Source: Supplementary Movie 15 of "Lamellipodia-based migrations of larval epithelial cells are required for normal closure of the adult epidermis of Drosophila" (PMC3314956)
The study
The author films the dorsal abdominal epidermis of living Drosophila pupae during metamorphosis and tests what controls the behaviour of the larval epithelial cells (LECs, large, polyploid). The other cell type is the histoblasts (small, diploid), the precursors of the adult epidermis.

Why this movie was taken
It is a wild-type recording, Supplementary Movie 2 recoloured to show signal intensity. All cells express DE-cadherin::GFP from a ubiquitin promoter; it outlines the cells at their adherens junctions. The ImageJ 'fire' look-up table codes intensity: dark blue is low, through purple and red to orange and yellow, high. One hemisegment of segment A2 is shown, as projections of confocal z-stacks. Green arrows: a, anterior (left); p, posterior (right); d, dorsal (top); v, ventral (bottom). The dorsal midline lies just outside the top. At 150 min, a left box marks three LECs and a right box shows the same three at the movie's start. The printed clock runs 22:00 to 34:29, apparently hours:minutes, probably after puparium formation. Image area is given as 244 μm2, probably meaning 244 by 244 µm.

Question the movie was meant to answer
How does the DE-cadherin signal at LEC junctions behave over time, and how does this relate to what the cells are doing?

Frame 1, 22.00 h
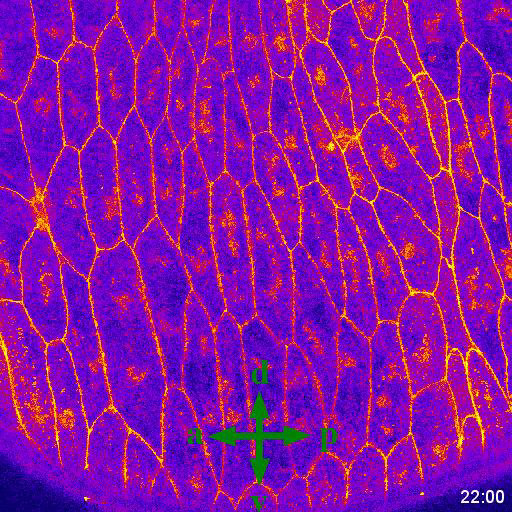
The dorsal epidermis of A2 is still a closed sheet of large polyploid larval cells, joined by adherens junctions. DE-cadherin binds its counterpart on the neighbouring cell and links through catenins to actin, so junctions hold the sheet together while transmitting actomyosin tension. From other work, LECs migrate during metamorphosis, then constrict apically, delaminate and die, while proliferating histoblasts replace them without opening a gap. Because a ubiquitin promoter drives DE-cadherin::GFP, changes along junctions should mostly reflect its delivery, removal or concentration as membrane shortens, rather than regulation of the native gene. The movie asks whether those changes accompany migration or constriction.

At 22:00 most LECs have broad apices, elongated dorsoventrally, and thin, continuous junctions, so cohesion is intact. Junctional cadherin is moderate across the anterior and central sheet and higher in many posterior cells, a difference that tissue depth could partly produce. Patchy signal inside cells is probably cadherin in secretory or endocytic compartments, though projection can add signal from below. At two places, one near the anterior edge and one dorsal and posterior, junctions converge on a small, intense patch; these may be LECs already constricting, but one frame cannot prove it. No field of small histoblasts is recognisable yet, and movement cannot be judged.

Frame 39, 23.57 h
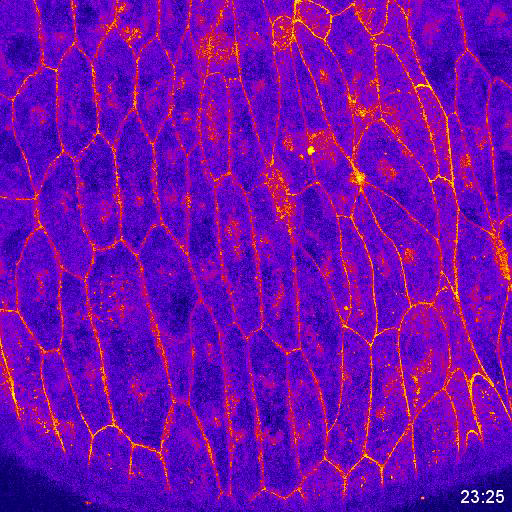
Individual LECs are now leaving the sheet by apical constriction while their neighbours close over the space. The earlier suspicion is confirmed: the anterior cell shrinks to an intense patch, and by about 23:00 neighbouring junctions meet where it was. The dorsal-posterior cell collapses even sooner, and by about 22:53 an adjacent LEC has constricted into an intense knot from which neighbouring junctions radiate; the knot is already weaker at 23:25. Further apices are narrowing centrally and at the posterior edge.

DE-cadherin rises most clearly in these shrinking apices, probably because junctional membrane is gathered into less perimeter, perhaps with uptake into vesicles. Actomyosin contraction probably drives the collapse, with intact adhesion transmitting its pull to the neighbours. Bright puncta and a grainy body near the first dorsal site travel about 17 µm away within 45 minutes, so they are probably debris carried by a mobile cell such as a haemocyte.

Elsewhere junctions stay continuous but look dimmer; bleaching or focus may contribute because the surroundings dim too. Nearly all LECs shift ventrally, mostly by 2–6 µm and by up to about 8 µm in ventral-posterior cells. The shared part may be drift of the animal, but the excess is tissue movement. Central LECs also move up to about 4 µm posteriorly and some at the anterior edge 1–2 µm anteriorly, so the sheet is starting to spread along this axis.

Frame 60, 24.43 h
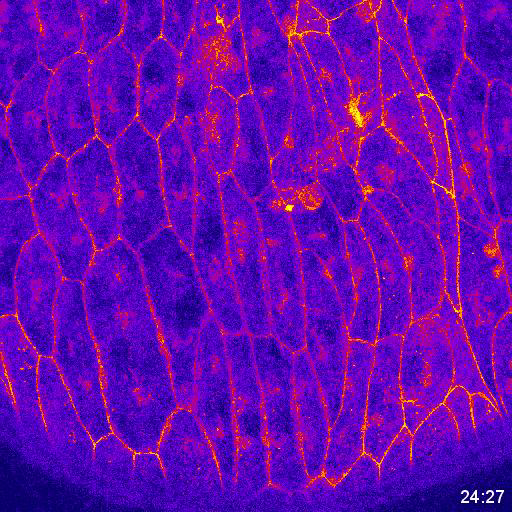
More LECs finish constricting, and the sheet reseals around each without a gap. The small dorsal apex collapses into an intense vertex by 23:37. The central LEC narrows to a compact DE-cadherin patch by 23:55, and the posterior-edge cell shrinks to a bright streak, then separate fragments by 24:18. At the earlier knot, neighbouring junctions now meet at a weak, small vertex, so high cadherin marks the closing phase and then fades as new contacts form.

The central LEC's patch slips off its vertex and rounds up by about 24:18, probably the extruded cell. A second grainy body with bright puncta reaches this site from the dorsal-posterior one, so it is probably a haemocyte carrying debris rather than part of the closing LEC. A branched, intense body lies dorsal-posteriorly until about 23:52, is absent from 23:58 to 24:06 and returns from 24:09. It flares and fades between frames while the junctions over it stay sharp, so it probably lies deeper.

Surviving junctions remain continuous but look dimmer centrally, with bleaching or depth possible causes. Posterior-ventral LECs keep moving ventrally, by about 15 µm since 22:00 against a few micrometres for many others, so this is directed movement rather than drift of the animal. Central LECs have meanwhile moved 3–7 µm posteriorly and those at the anterior edge about 3 µm anteriorly; no single direction is yet shared.

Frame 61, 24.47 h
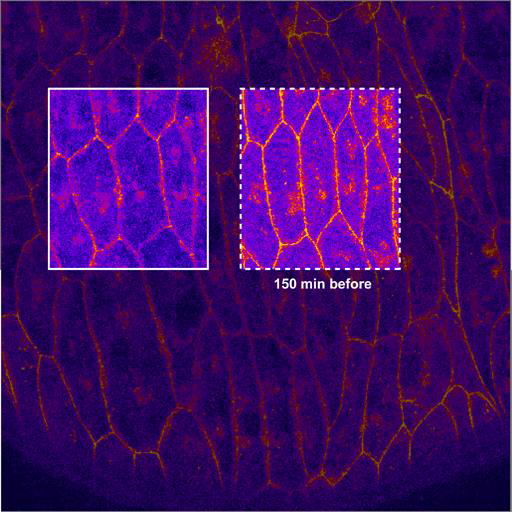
The three boxed LECs have lost part of their junctional DE-cadherin signal over 150 minutes, yet they remain attached side by side. Their junctions, strong and sharp at the start, are now thinner, patchier and in places faint, though still traceable, and stand out about a third less from the cells. The rest of the sheet is dimmed only for this comparison, and its junctions have not visibly moved since 24:27.

Assuming both boxes share a scale, the LECs have widened along the anteroposterior axis, from roughly 13–17 to 15–22 µm, and shortened slightly dorsoventrally. Their perimeters appear to change little, so stretching alone is unlikely to explain the weaker signal. However, signal inside these cells has fallen by about a fifth, and posterior junctions have weakened by roughly a fifth or more. Much of the loss is therefore shared by the sheet, as bleaching, depth or a general fall in DE-cadherin would produce, and any excess in these LECs is modest. In other work on these cells, falling endocytosis goes with less junctional E-cadherin (PMC11472926), so faster removal need not be the cause.

These widening LECs contrast with constricting ones, whose cadherin concentrated. Probably they are spreading into space freed by lost neighbours.

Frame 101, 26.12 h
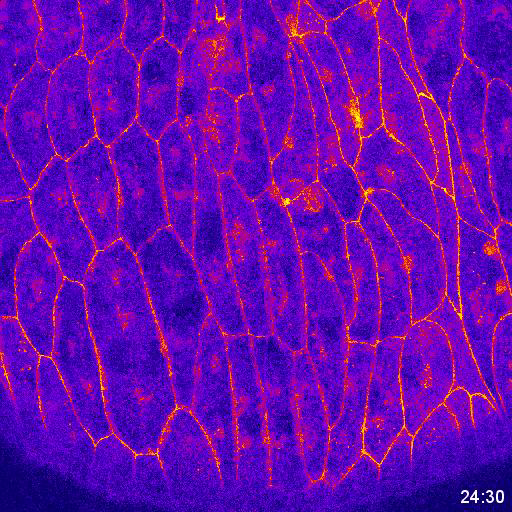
The LEC sheet is essentially unchanged, because the printed clock reads only 24:30: the recording paused for the comparison, so this is not more than an hour of development. The three compared LECs keep the same vertices and the same thin, patchy junctions. The stronger signal across the surrounding sheet comes from lifting the dimming, not from cadherin recovery.

The whole sheet now shows two states side by side. Anterior and central LECs keep broad apices with weak but mostly traceable DE-cadherin, so lower cadherin has not visibly broken cohesion. Where the central LEC closed, neighbouring junctions meet directly, so the sheet is resealed. An intense punctum overlies that vertex beside a grainy body, but it lay several micrometres away minutes earlier, so it is probably mobile debris rather than junctional cadherin. A more dorsal-posterior intense streak lies along a junction; because it has come and gone before, it is more likely material beneath the epithelium than a collapsing LEC. Migration cannot be judged from this interval.

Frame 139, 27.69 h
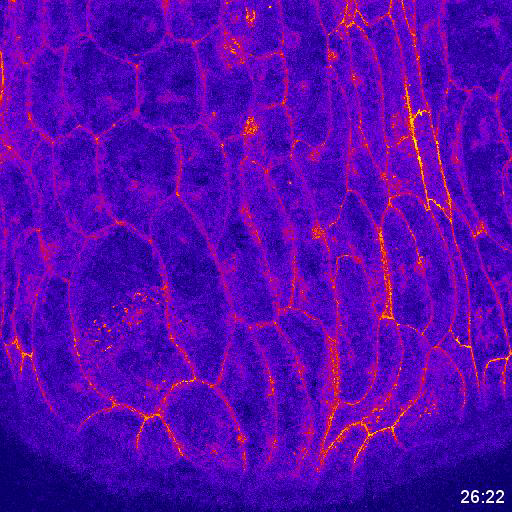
The LECs now move in different directions by region: central cells go posteriorly, anterior and central ventral cells dorsally, and posterior cells ventrally. Central LECs shift about 11–19 µm posteriorly, gathering pace after about 25:00. Ventral vertices in the anterior half stay almost still until about 25:08, then move dorsally by roughly 15–18 µm. Posterior-ventral LECs continue ventrally by about 15 µm. Opposite directions rule out whole-animal drift, though pulling by constricting neighbours could add to active migration; in other recordings LECs first migrate posteriorly behind lamellipodia (PMC7132776).

Some LECs spread strongly, the middle compared LEC from about 20 to 39 µm and its posterior neighbour from about 15 to 22 µm, shortening only slightly, while the anterior one hardly widens. Their junctional DE-cadherin falls by about another 30% and becomes more diffuse, although signal inside the cells scarcely changes. It stays high around narrow posterior cells and rises at a shortening junction near the anterior edge, so bleaching alone is unlikely. Probably spreading dilutes cadherin or its turnover changes, whereas compression concentrates it.

The dorsal-posterior intense body breaks into a trail of puncta, gone by 26:04. Other puncta beneath a large ventral LEC peak at about 25:26–25:47 and overlap its boundary. Both fields wax and wane over the same period, favouring debris or haemocyte material below the epithelium over endocytosed cadherin.

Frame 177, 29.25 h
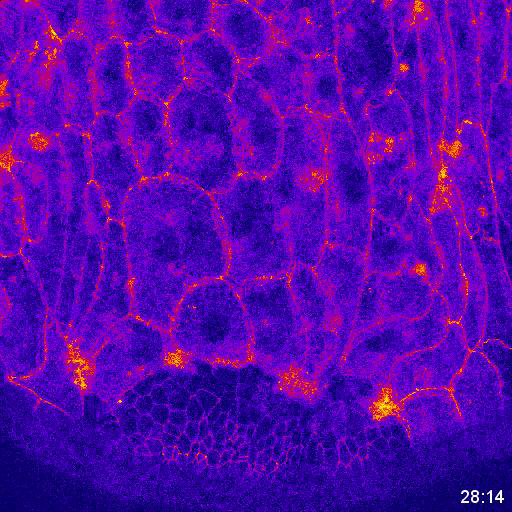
The LECs now move together, and histoblasts follow directly behind them. Anterior and central LECs shift posteriorly by roughly 20–30 µm and dorsally by about 15–20 µm. Near the ventral edge the dorsal shift reaches about 48 µm, roughly 0.4 µm/min and about twice as fast as before, so the large ventral LECs shorten dorsoventrally. From about 27:00 histoblasts come into view as a mosaic of apices only a few micrometres wide with thin DE-cadherin junctions. Their front advances with the LECs and leaves no gap. Active LEC migration, histoblast expansion and pull from constricting cells could all contribute; the frames do not separate them.

LECs bordering the histoblasts constrict preferentially. A triangular border LEC collapses to an intense patch by 27:56, and others shrink anterior and posterior to it. DE-cadherin concentrates in these apices, while nearby broad, moving LECs keep thinner junctions, supporting the link between high signal and constriction. The puncta in the large ventral LEC are largely gone by 27:00.

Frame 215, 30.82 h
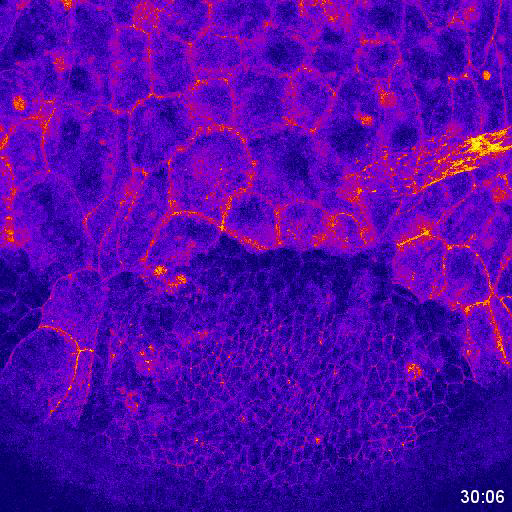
Histoblasts now replace the LECs rapidly, advancing dorsally as border LECs drop out. The histoblast front moves about 50 µm in 112 minutes, against about 20 µm for the LECs just ahead and only 5–15 µm for those farther dorsally, so LECs between them shorten or leave. Meanwhile these LECs keep migrating posteriorly by about 23–30 µm, so their movement is not simply a push from the advancing front. Histoblast apices stay only a few micrometres wide, so the growing field must gain cells, probably by division and entry from ventral tissue. A second histoblast field apparently emerges anteriorly, leaving large LECs between the two.

A central border LEC rounds into an intense patch by 28:53, then vanishes by 29:10; its posterior counterpart closes more slowly. Faint rounded bodies later lie within the histoblast field, probably delaminated LECs or haemocytes beneath.

The large ventral LEC shrinks from roughly 50 to 40 µm in both directions while its junctional DE-cadherin strengthens, suggesting it is passing from migration to constriction.

From 28:53, intense strands converge dorsal-posteriorly. They could be apical membrane pleated toward a constricting LEC, or underlying tissue.

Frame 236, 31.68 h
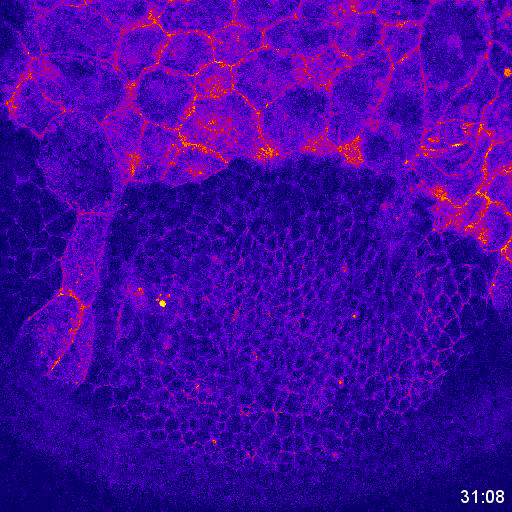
Histoblasts replace border LECs faster: their front advances dorsally about 40 µm in 62 minutes, against roughly 8 µm for LECs two rows ahead. The LECs between must therefore shrink. Three small border LECs collapse into intense DE-cadherin patches, the first compact by 30:48 and the other two by 31:08, and posterior border LECs compact similarly. Just dorsally, a broad round LEC flattens from about 40 to 27 µm dorsoventrally, and a small one narrows. Cadherin also rises across these apices, consistent with gathered membrane or endocytic uptake. Active constriction and pushing by histoblasts remain inseparable.

Between the two histoblast fields, an LEC stretches dorsoventrally from about 26 to 38 µm while narrowing, with little cadherin enrichment; deformation alone therefore need not concentrate it.

Granular bodies beneath the anterior histoblasts change within minutes and are nearly gone by 31:08, probably haemocytes clearing LEC remnants. The dorsal-posterior strands fade into thin arcs without a visible LEC closing there, weakening the constriction-pleat explanation.

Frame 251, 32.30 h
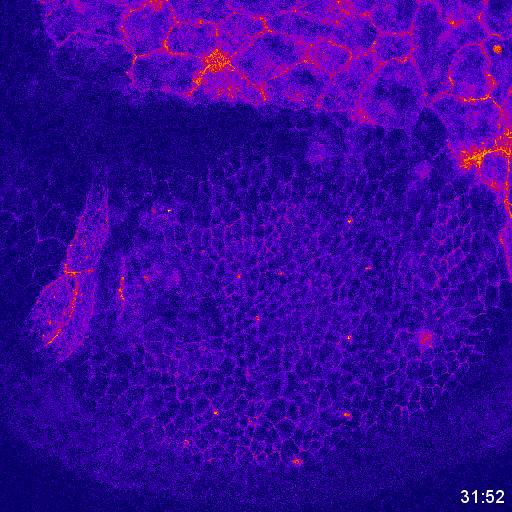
LECs continue to close one at a time, the clearest being the small LEC two rows dorsal to the border. It collapses into an intense star of DE-cadherin by 31:47, with neighbouring junctions drawn toward it. Posterior border LECs gather into a similar fan. Of the three collapsed central border LECs, only the posterior one leaves a weak patch, carried about 16 µm dorsally, while the star shifts about 12 µm.

The stretched LEC between the histoblast fields lengthens to about 47 µm by 31:47, and its dorsal junction shortens from roughly 16 to 8 µm. It and its ventral neighbours become grainy, perhaps from cadherin endocytosis as they too begin constricting.

The broad anterior LEC dorsal to it fades without shrinking first, and histoblast junctions disappear beside it, so this tissue has probably left the imaged depth rather than delaminated.

An intense punctum beneath the anterior histoblasts moves dorsally at up to about 4 µm/min, far faster than the epithelium, supporting debris carried by a haemocyte.

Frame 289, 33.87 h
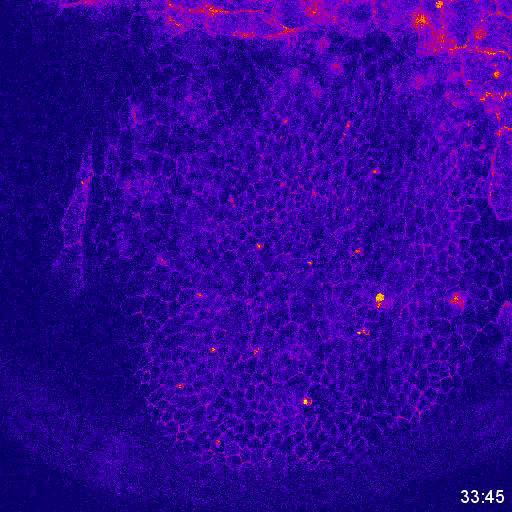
The histoblasts keep expanding and replacing LECs, though the tissue-bound marks let us separate movement from growth. Small DE-cadherin puncta ride smoothly with the histoblasts, about 28 µm dorsally near the ventral edge and 35–40 µm farther dorsally. The tissue between them therefore lengthens dorsoventrally while its cells stay small, consistent with division, intercalation or both.

The visible LEC border retreats about 31 µm, and central border LECs flatten into cells elongated anteroposteriorly. Intense patches persist mainly among posterior border LECs. The star-shaped LEC fades by 32:49, but LECs also leave the field dorsally, so not every loss is delamination. Histoblast junctions fill the dim strip below the border, posterior side first. This supports tissue re-entering the imaged depth, so the earlier front speeds may partly reflect visibility.

The LECs between the histoblast fields narrow greatly, their grainy cadherin peaking around 32:10–32:31 and then fading. No intense closing knot appears, so constriction and loss of focus remain possible. Larger bodies appear and shift within minutes, probably haemocytes.

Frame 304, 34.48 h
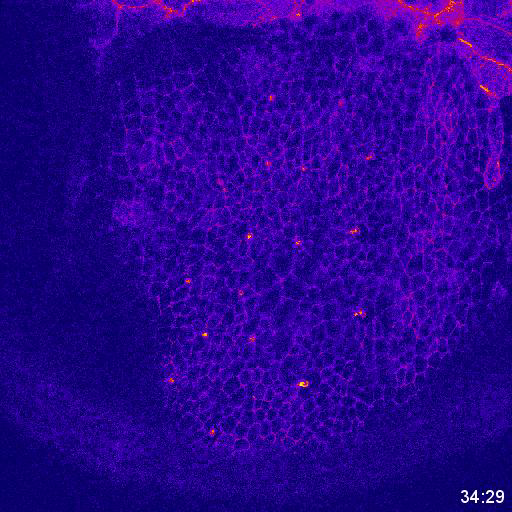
Histoblasts now form a continuous mosaic over most of the imaged area still in focus, but their expansion has slowed. Puncta carried by the tissue move only about 5–8 µm dorsally near the ventral edge and up to 11 µm farther dorsally in 44 minutes, so the sheet between them still lengthens, as before. The anterior strip is too dark to tell which cells occupy it.

The LECs still visible lie at the dorsal and dorsal-posterior margins. One posterior LEC tapers to a narrow strip, its ventral tip retreating about 15 µm, beside dorsoventrally elongated histoblasts, perhaps stretched by its withdrawal. Dorsal to it, a grainy border LEC condenses into an intense DE-cadherin patch at about 34:08–34:14 and is only a small, weaker spot by 34:29, so it is probably closing, although depth also changes.

The narrow anterior LEC fades abruptly between 33:59 and 34:08 without a closing knot. Nearby histoblasts sharpen at once, the haemocyte-like bodies vanish, and a small LEC at the posterior edge disappears within minutes, so a change of imaged depth is likelier than delamination.

Across the movie, then, junctional DE-cadherin is weak in LECs that spread and move, and concentrates as they constrict; part of the early weakening is shared by the whole sheet, and what drives the rest remains inferred.

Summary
The dorsal A2 epidermis replaces its large LECs with small histoblasts while staying sealed, because adherens junctions keep neighbours joined as cells move and leave. At 22:00 LECs form a closed sheet with sharp DE-cadherin junctions. Isolated LECs constrict and disappear by 24:18, and neighbours close over each site. Movement begins early but unevenly: posterior-ventral LECs go ventrally by about 15–19 µm before 24:30, while the compared LECs widen and their junctions weaken. By 26:22 central LECs have moved 11–19 µm posteriorly, and after about 25:08 anterior and central ventral LECs move dorsally. Posterior and dorsal movement then continue together to 28:14, and posterior movement goes on to 30:06. Histoblasts appear from about 27:00 and advance behind the LECs, while border LECs collapse in succession, notably from 27:56 to 31:47. By 34:29 small histoblasts fill most of the area in focus, their expansion has slowed, and the LECs still visible lie at its dorsal and dorsal-posterior margins. Probably LEC migration, actomyosin constriction and histoblast growth act together; their shares cannot be separated here. Depth changes exaggerate some histoblast front speeds and LEC losses.

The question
Junctional DE-cadherin is low in LECs that spread and move, then rises as they constrict. The movie answers this partly: the association is visible, its cause is not. The 24:30 comparison is weaker evidence than it looks. The three LECs lose about a third of their junctional contrast, but signal inside cells falls by about a fifth and posterior junctions weaken by about a fifth or more, so bleaching, depth or a sheet-wide decline explains much of it. The next interval is more telling: by 26:22 spreading LECs lose about another 30% of junctional contrast while signal inside them hardly changes and some narrow posterior junctions stay bright. At 28:14 broad LECs keep faint junctions while border LECs condense into intense patches; at 31:08 shrinking border LECs are again enriched. This and strengthening in a large ventral LEC by 30:04 argue against bleaching alone. Membrane crowding and altered trafficking remain unresolved, as does whether lower cadherin permits movement.

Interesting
Some LECs constrict by 24:18, before histoblasts are visible nearby, whereas later losses concentrate at the border. Contact may therefore promote delamination without being required. Other work likewise describes infrequent isolated LEC losses at 20–25 h, rapid clustered ones later, and preferential loss at the border as histoblasts expand (PMC11472926). I am fairly confident of the pattern, less of its cause; ablating histoblasts or blocking their division and mapping LEC exits would test it.

Histoblast junctions look fainter than most LEC junctions, clearly at 31:08, although one ubiquitin promoter drives the reporter. Histoblasts may hold less cadherin per junction or turn it over differently. Confidence is moderate, since depth and junction height matter; depth-corrected imaging of endogenously tagged DE-cadherin, with FRAP, would test it.

Histoblasts beside the withdrawing posterior LEC strip are elongated dorsoventrally at 34:29. The LEC may stretch them through shared junctions, but oriented growth or compartment identity could also explain this. Confidence is low to moderate; cutting the strip by laser and measuring recoil and shape relaxation, alongside a compartment marker, would distinguish these.

